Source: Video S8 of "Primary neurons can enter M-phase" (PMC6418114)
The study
The authors force cell cycle re-entry in cultured mouse hippocampal neurons (from embryonic day 17, transfected after 15 days in vitro), interfere with cell cycle checkpoints, and follow what the neurons do.

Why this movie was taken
It follows one live neuron after checkpoint inhibition. The neuron expresses t1EK2 (truncated Cyclin E fused to Cdk2, to drive cell cycle re-entry), dominant-negative p53 (to block p53 function) and topoisomerase-2α (to help untangle sister chromatids). Red is RFP, showing cell shape; green is H2B-EGFP, marking chromatin. Monastrol (100 µM, an Eg5 inhibitor, for synchronization) was given on the day of transfection; one day later it was washed out and caffeine (3 mM) added to inhibit G2 checkpoint signalling. The main view is the red/green overlay; the lower-right insert is enlarged H2B-EGFP signal. 20x objective, frames 15 or 30 min apart; the printed clock runs from 0 to 1108 min. No scale bar is visible in the frames supplied. Other green spots in the field are not identified.

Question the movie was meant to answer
How do the neuron's shape and its chromatin behave over time after this treatment?

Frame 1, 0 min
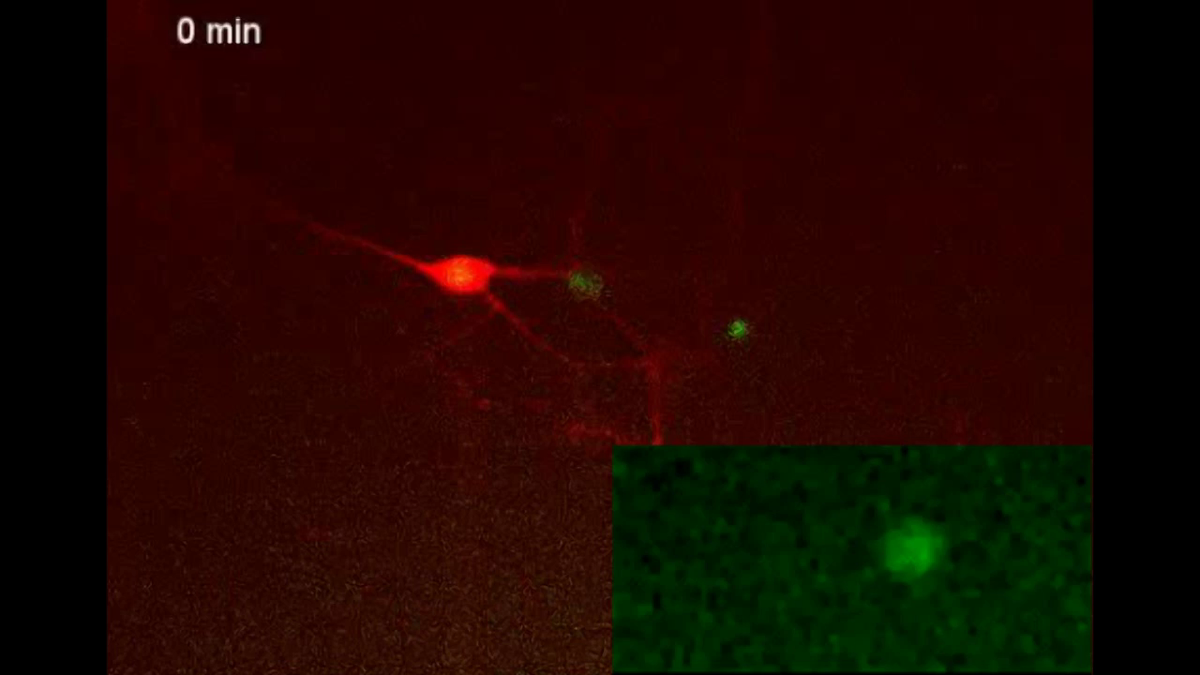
This hippocampal neuron is a postmitotic cell that normally stays out of the cycle for life, its Cdks held in check and its microtubules committed to supporting axon and dendrites rather than a spindle. The t1EK2 fusion supplies Cyclin E-Cdk2 activity to push it through G1/S and into DNA replication. In cycling cells, unfinished or damaged DNA then activates ATM/ATR and Chk1, which keep Cdk1 off in G2, while p53 sustains the arrest through p21. Here dominant-negative p53 weakens that second brake, caffeine the first, and extra topoisomerase-2α should help sister chromatids disentangle. Monastrol washout frees Eg5, which a bipolar spindle needs. The test is whether a differentiated neuron now enters mitosis, and whether it divides, stalls or dies.

At the start the neuron still looks differentiated and intact: RFP fills a spindle-shaped soma with several tapering, smooth neurites, one of them branched, so the cell has not rounded up. H2B-EGFP marks a single, roughly round, fairly even chromatin mass within the soma, with no resolvable chromosomes or metaphase plate. That fits an interphase nucleus, but H2B cannot tell G1, S and G2 apart, so re-entry itself is assumed from the treatment. The other H2B-EGFP-like spots nearby are unidentified.

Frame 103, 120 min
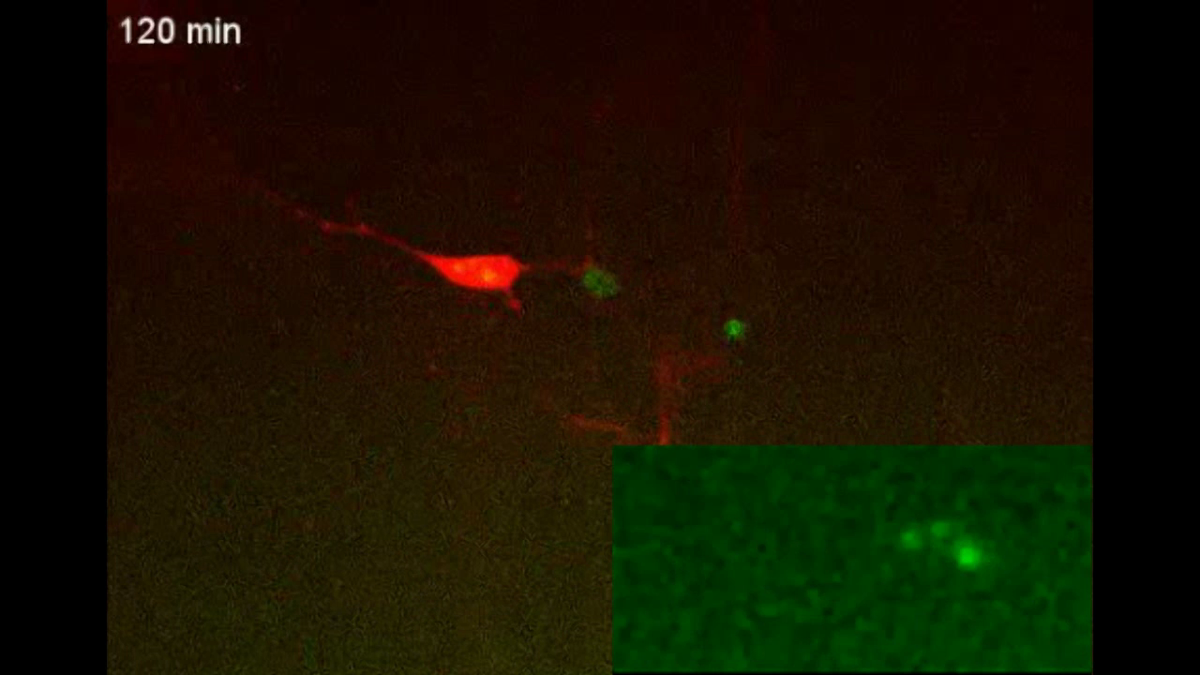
The neuron appears to have left interphase: between 60 and 90 min its H2B-EGFP-marked chromatin collapses from an even, round nucleus into a smaller, brighter, irregular bar, and by 120 min it lies as three separate, unequal clumps. Caffeine probably released Cdk1 from ATM/ATR-Chk1 restraint, allowing condensin-driven compaction and nuclear envelope breakdown, though no marker here reports either. The scattered clumps do not resemble two matched anaphase sets; a disorganised or multipolar spindle could have dispersed the chromosomes. Apoptotic chromatin fragmentation is the main alternative, but the soma is neither shrunken nor visibly blebbing.

The RFP-filled soma lengthens rather than rounding, and its neurites withdraw: the lower branch shortens to a stub, the process opposite the long neurite fades, and the long neurite becomes knobbly. Mitotic kinases may be dismantling the stable microtubules that support neurites, although early degeneration would look similar. No cleavage furrow is visible.

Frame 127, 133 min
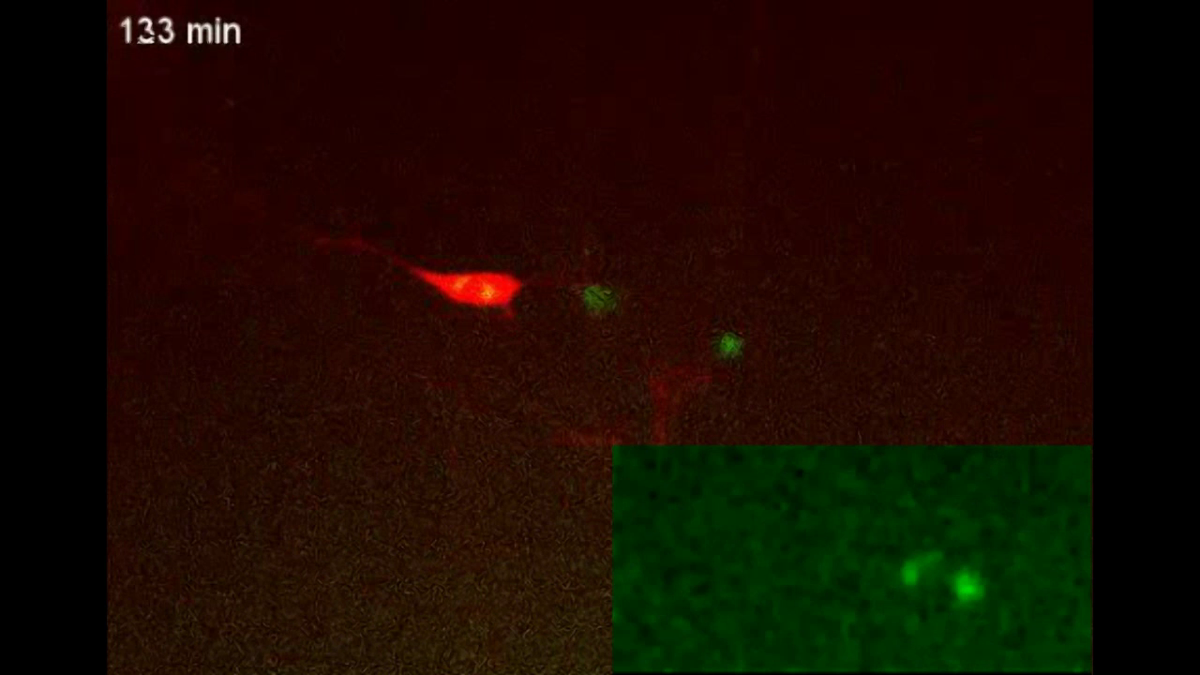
The neuron's chromatin is sorting into two groups, as if a late-joining set of chromosomes had been gathered to one side. The middle H2B-EGFP clump now merges with the one nearer the long neurite, forming a bilobed mass, while a clear gap opens before the compact, brighter mass at the opposite end of the soma. This makes an anaphase-like segregation more plausible than my previous note allowed, with lagging chromatin perhaps pulled to one pole. The outermost masses are no farther apart than at 120 min, though, so no further spindle elongation is evident, and at this resolution the clumps could simply have drifted together. Apoptotic fragments would more often multiply than coalesce, which weakens that alternative without excluding it.

The RFP-filled soma stays elongated and smooth, with no furrow between the two masses, so cytokinesis has not visibly begun. The lower neurite stub is shorter still; the long neurite's fainter tip may partly reflect softer focus.

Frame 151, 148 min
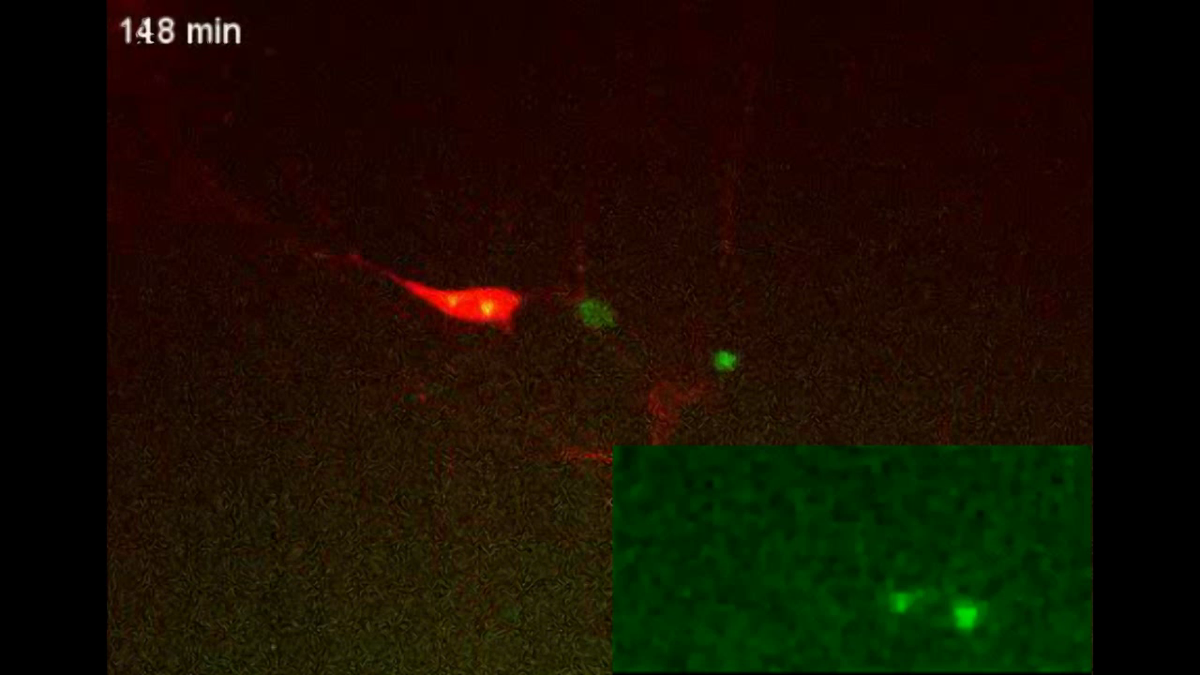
The neuron's chromatin is resolving into two compact sets, and they move modestly apart, which strengthens the anaphase-like reading. The bilobed H2B-EGFP mass nearer the long neurite condenses to a small spot with a faint tail pointing toward its partner, perhaps trailing chromosome arms or lagging chromatin being drawn in. The centre-to-centre gap widens by about a fifth. Once the drift shared by the unidentified nuclei is allowed for, most of this comes from the brighter mass shifting toward the far end of the soma, while the smaller one moves little. Kinesin-5 (Eg5), freed by the washout, could be helping to push spindle poles apart, but no spindle is labelled and a focus change may add to the sharpening. The masses remain unequal in brightness, so segregation may be uneven. Two persistent, discrete masses fit apoptotic fragmentation less well, without excluding it.

The RFP-filled soma still shows no furrow between the sets: it tapers smoothly into the long neurite and keeps its lower stub. Chromatin separation is therefore running ahead of any visible cytokinesis, and the cell has not rounded up.

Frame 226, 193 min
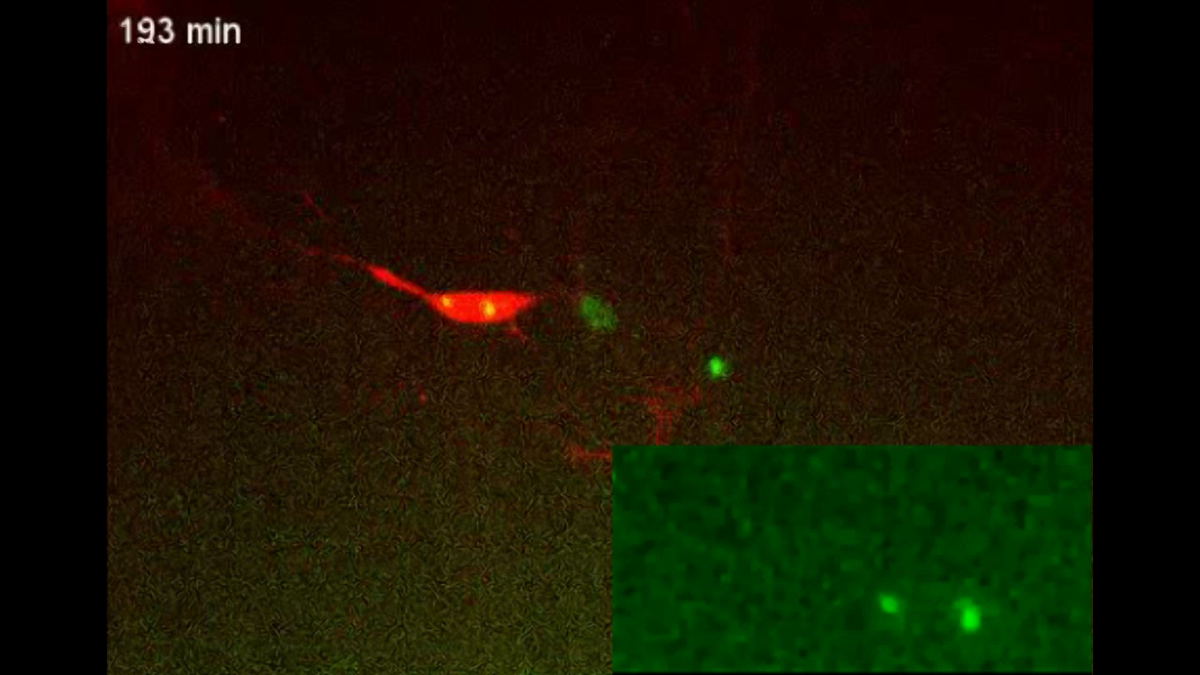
The neuron separates its two chromatin sets further, then pauses. The centre-to-centre H2B-EGFP gap widens by roughly a fifth between 148 and 178 min, mostly because the set nearer the long neurite moves to that end of the soma, and it does not widen from 178 to 193 min. This set spreads into a wedge trailing toward its partner at 163 min, then draws in to a compact spot by 193 min, as lagging arms or a thin bridge might when pulled in. Directed separation supports an anaphase-like process, but typical cycling cells finish anaphase in minutes, so the spindle here is probably weak or hindered. Both sets stay small, bright and unequal, with no sign of decondensing into daughter nuclei; apoptotic condensation therefore remains possible.

The soma still forms no furrow between them. Instead its far end sharpens, the lower stub thins and lengthens slightly, and the long neurite narrows at its base beyond a travelling swelling. That neck lies outside both chromatin sets, so it looks like cytoplasmic remodelling, not cytokinesis.

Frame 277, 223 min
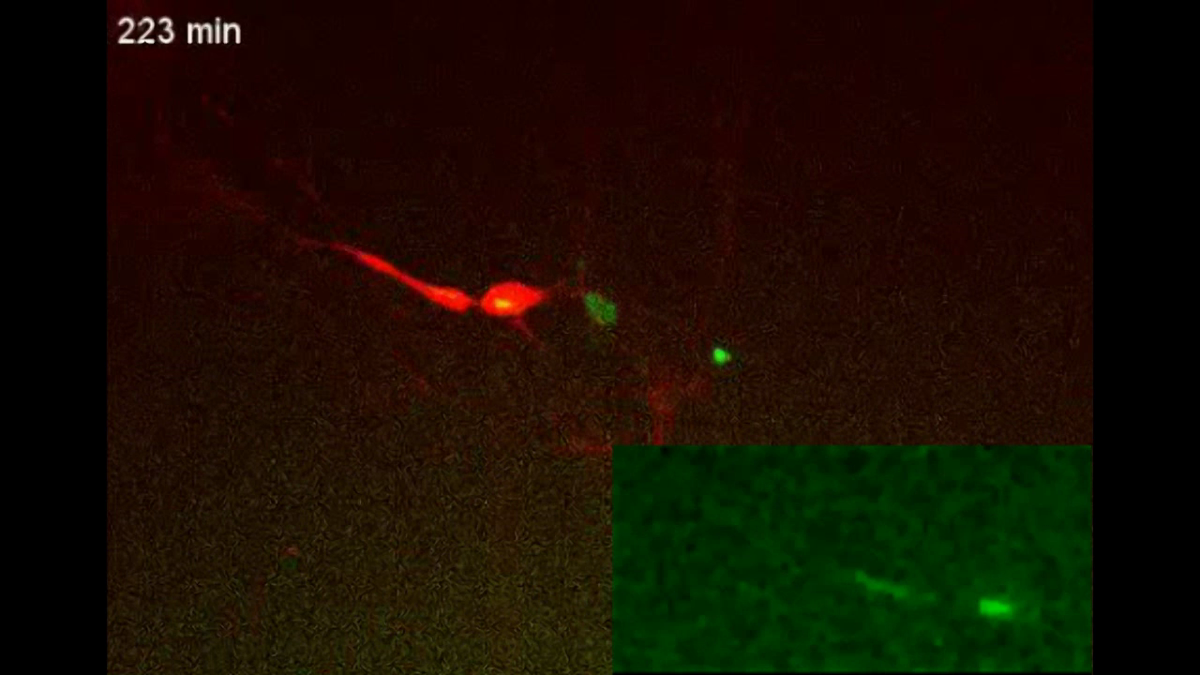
The neuron now appears to begin cytokinesis: between 208 and 223 min its RFP-filled soma pinches to a narrow neck between the two chromatin sets, leaving H2B-EGFP on both sides. The sets, which had paused, jump apart in the same 15 min. Their gap widens by about 40%, and the brighter one moves away from the neck as well, so chromatin is being pulled or carried in both directions while the cell constricts. Late spindle elongation or flow of cytoplasm into the two lobes could do this. A furrow in that place, formed this fast, fits an actomyosin ring positioned by spindle midzone signals to RhoA, though neither is labelled. Degenerative beading could also constrict a cell, but a neck placed between segregated chromatin favours division. RFP still seems to bridge the neck, so abscission is not shown.

The division looks unequal. One lobe is rounded, holds the brighter, bar-like chromatin and keeps the lower process; the other is slender and runs into the long neurite, so the cell divides without retracting it. In that slender lobe, H2B-EGFP stretches into a faint streak directed toward the neck: trailing arms or a bridge may persist, or the narrowing lobe is squeezing it.

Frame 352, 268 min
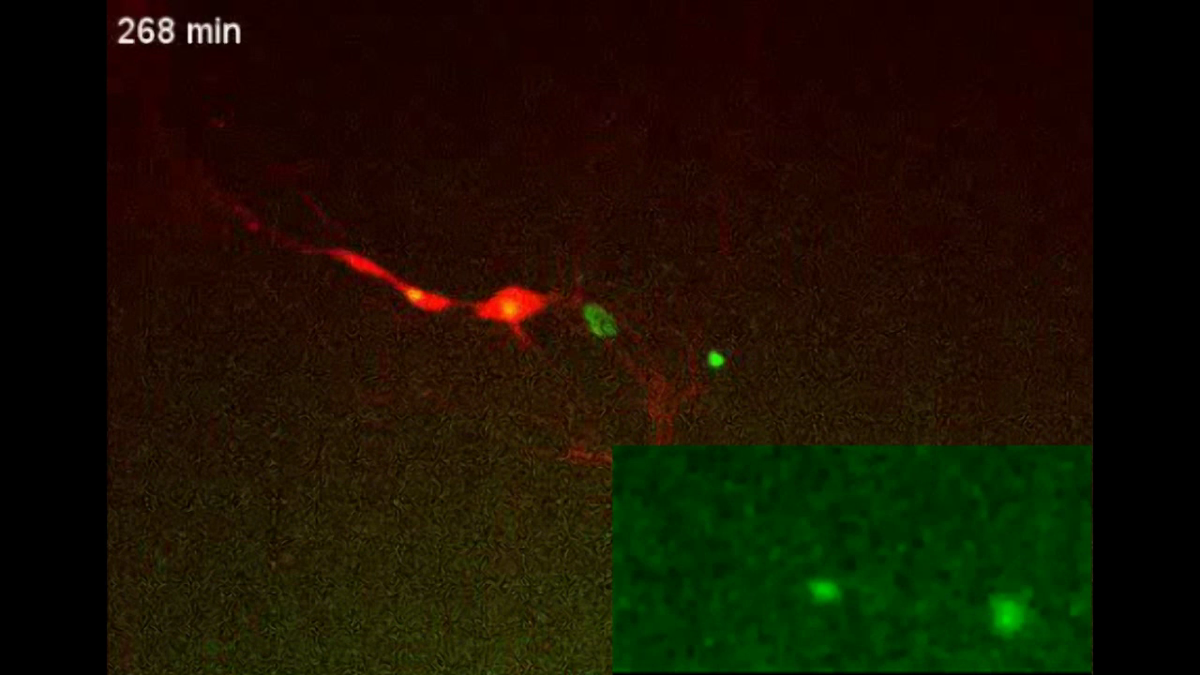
The two halves of the dividing neuron are moving apart, and the chromatin bound for the slender half has cleared the neck. Its H2B-EGFP streak shortens by 238 min and becomes a compact spot by 253 min, displaced toward the long neurite. The distance between the two sets grows by about 60%, most of it before 253 min and almost entirely through this set's movement. No H2B-EGFP remains detectable in the neck, so the streak was probably trailing arms or a stretched bridge that has now been pulled in or resolved, perhaps aided by topoisomerase-2α; a thin strand would escape detection.

The furrow persists, and the neck is drawn into a longer, dim RFP strand resembling an intercellular bridge. Cytoplasmic continuity means abscission is still unproven. The chromatin in the rounder half changes from a bar to a broader, softer-edged spot, perhaps early decondensation, although focus could mimic this. Both halves keep processes and neither visibly fragments, which favours division over apoptosis, but the chromatin sets remain unequal.

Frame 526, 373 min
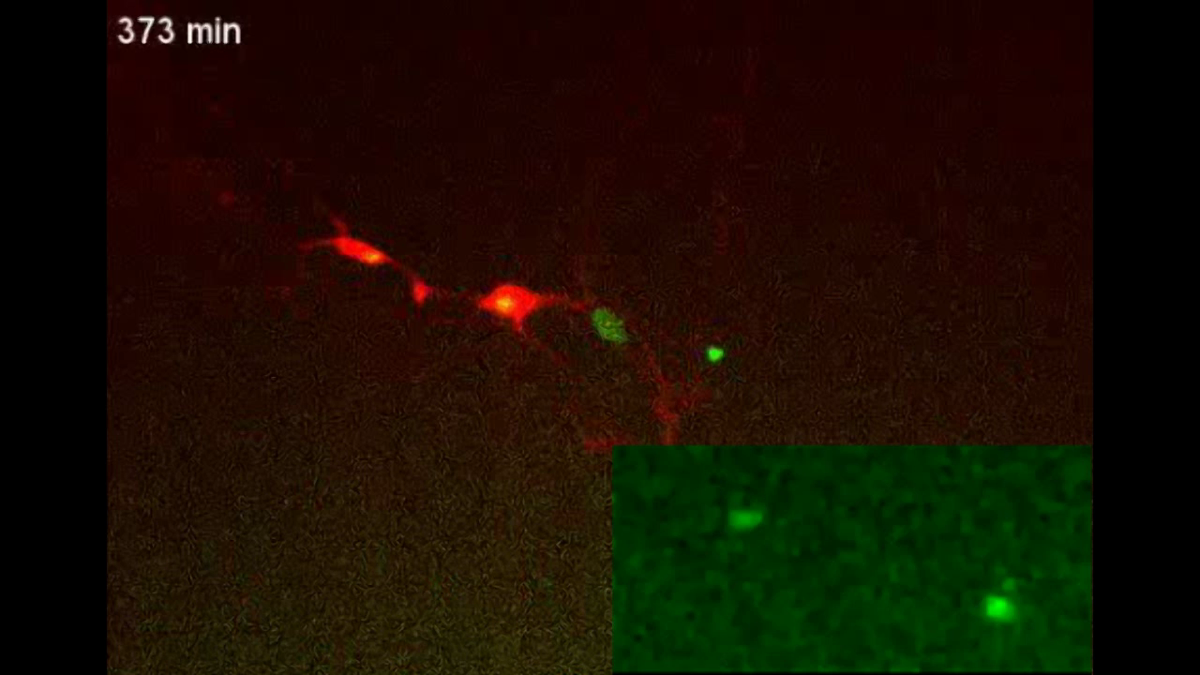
The dividing neuron's slender half is now becoming a separate cell body, its chromatin travelling along the former long neurite. This H2B-EGFP spot moves steadily out of the swelling beside the neck and into the next one, then nearly stops by about 343 min, with the gap between chromatin sets widened by nearly half. RFP-filled cytoplasm gathers around it, leaving a small triangular remnant joined by a thin strand. Such travel resembles nuclear transport. Kinesin-1 and dynein both move nuclei in mouse granule neurons [PMC11310688], and fly photoreceptor neurons forced through mitosis send one daughter nucleus into the axon by kinesin [PMC3510051]; actomyosin is another candidate. Anaphase spindle elongation is unlikely to act this late and far.

The RFP link between remnant and rounder half is now barely detectable, so a fine bridge could remain but abscission cannot be judged. The long neurite's distal part fades to short, forked processes. The rounder half does the reverse: its far-side process, nearly lost during chromatin condensation, fills with RFP again and reaches the neighbouring unidentified nucleus by about 313–343 min, and its lower process becomes traceable. Microtubule-supported neurites are probably being rebuilt or refilled after mitosis.

The rounder half's chromatin is compact again from 283 min, so the decondensation I suggested was probably focus. Two small, unequal sets still leave daughter viability unproven, though neither half fragments.

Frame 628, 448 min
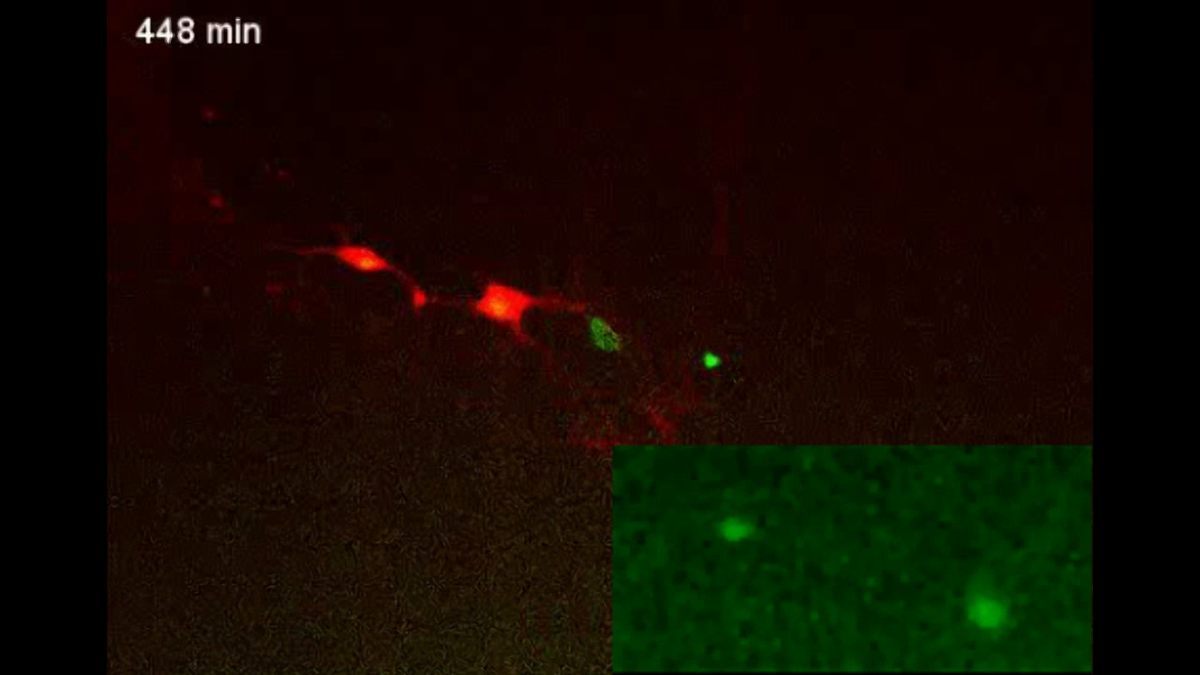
The two halves have stopped moving apart and now hold their positions as separate, process-bearing cell bodies. The gap between the H2B-EGFP sets is essentially unchanged over 75 min; the small displacement they show is shared by the neighbouring unidentified nucleus, so it is stage or field drift. Whatever carried chromatin into the long neurite has therefore ceased or stalled.

A faint RFP strand again links the triangular remnant to the rounder half, most clearly around 403–418 min, so my suggestion that abscission was near or complete was premature; a thin intercellular bridge probably persists.

The rounder half's chromatin becomes broader, softer and dimmer, compatible with early decondensation after Cdk1 activity falls, but focus misled me before and no nuclear envelope is labelled. The other set stays small. The rounder soma turns more angular, while the slender half trades its forked tip for a single thin process, suggesting continued cytoskeletal remodelling. Neither blebs nor fragments, so both survive so far.

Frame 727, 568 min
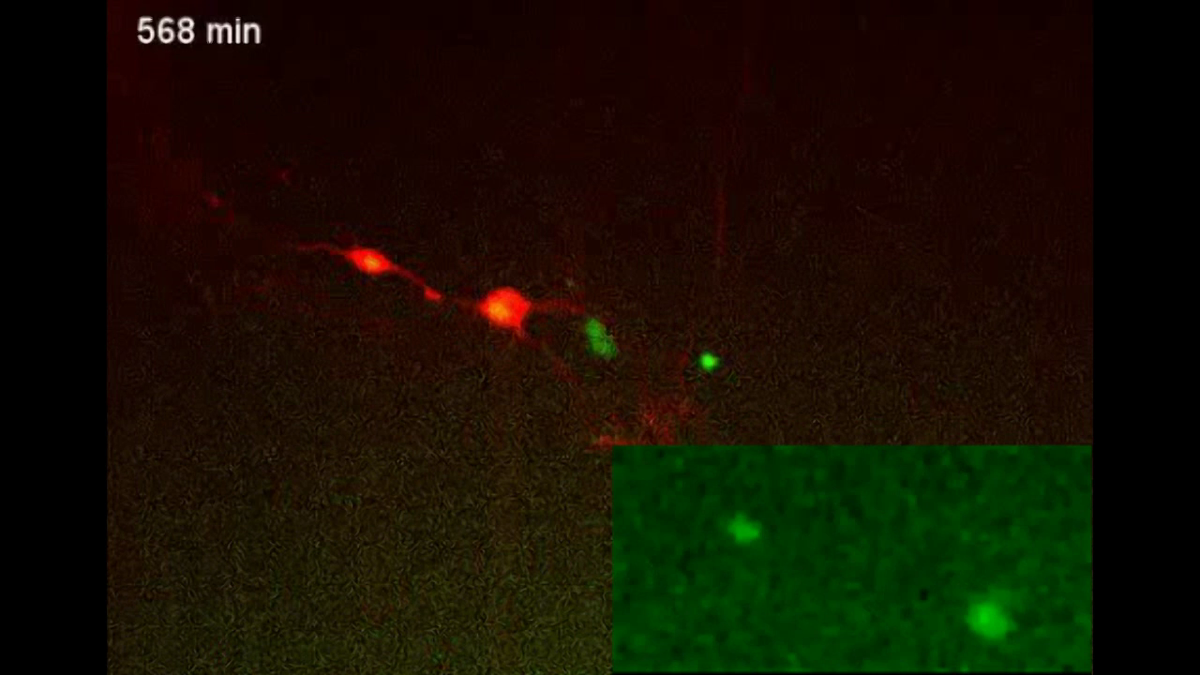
The two halves of the neuron persist as separate cell bodies, and little moves over these two hours: the H2B-EGFP sets keep essentially the same spacing, so segregation and chromatin transport have stopped.

The change is in the cytoplasm. The triangular remnant near the old division site shrinks to a small bead, and the strand linking it to the slender half straightens. Cortical tension probably draws the strand taut while the remnant's contents drain into that cell body. A faint RFP link still reaches the rounder half, so abscission seems stalled or very slow. The rounder soma loses its angular outline, yet keeps its side process and thin lower process, so it is not simply retracting its neurites.

The rounder half's chromatin stays broad and soft-edged throughout, which makes decondensation more credible than a brief focus shift. The slender half's set stays smaller, so unequal inheritance remains likely. Neither half blebs or fragments, arguing against rapid apoptosis, though long-term viability is untested.

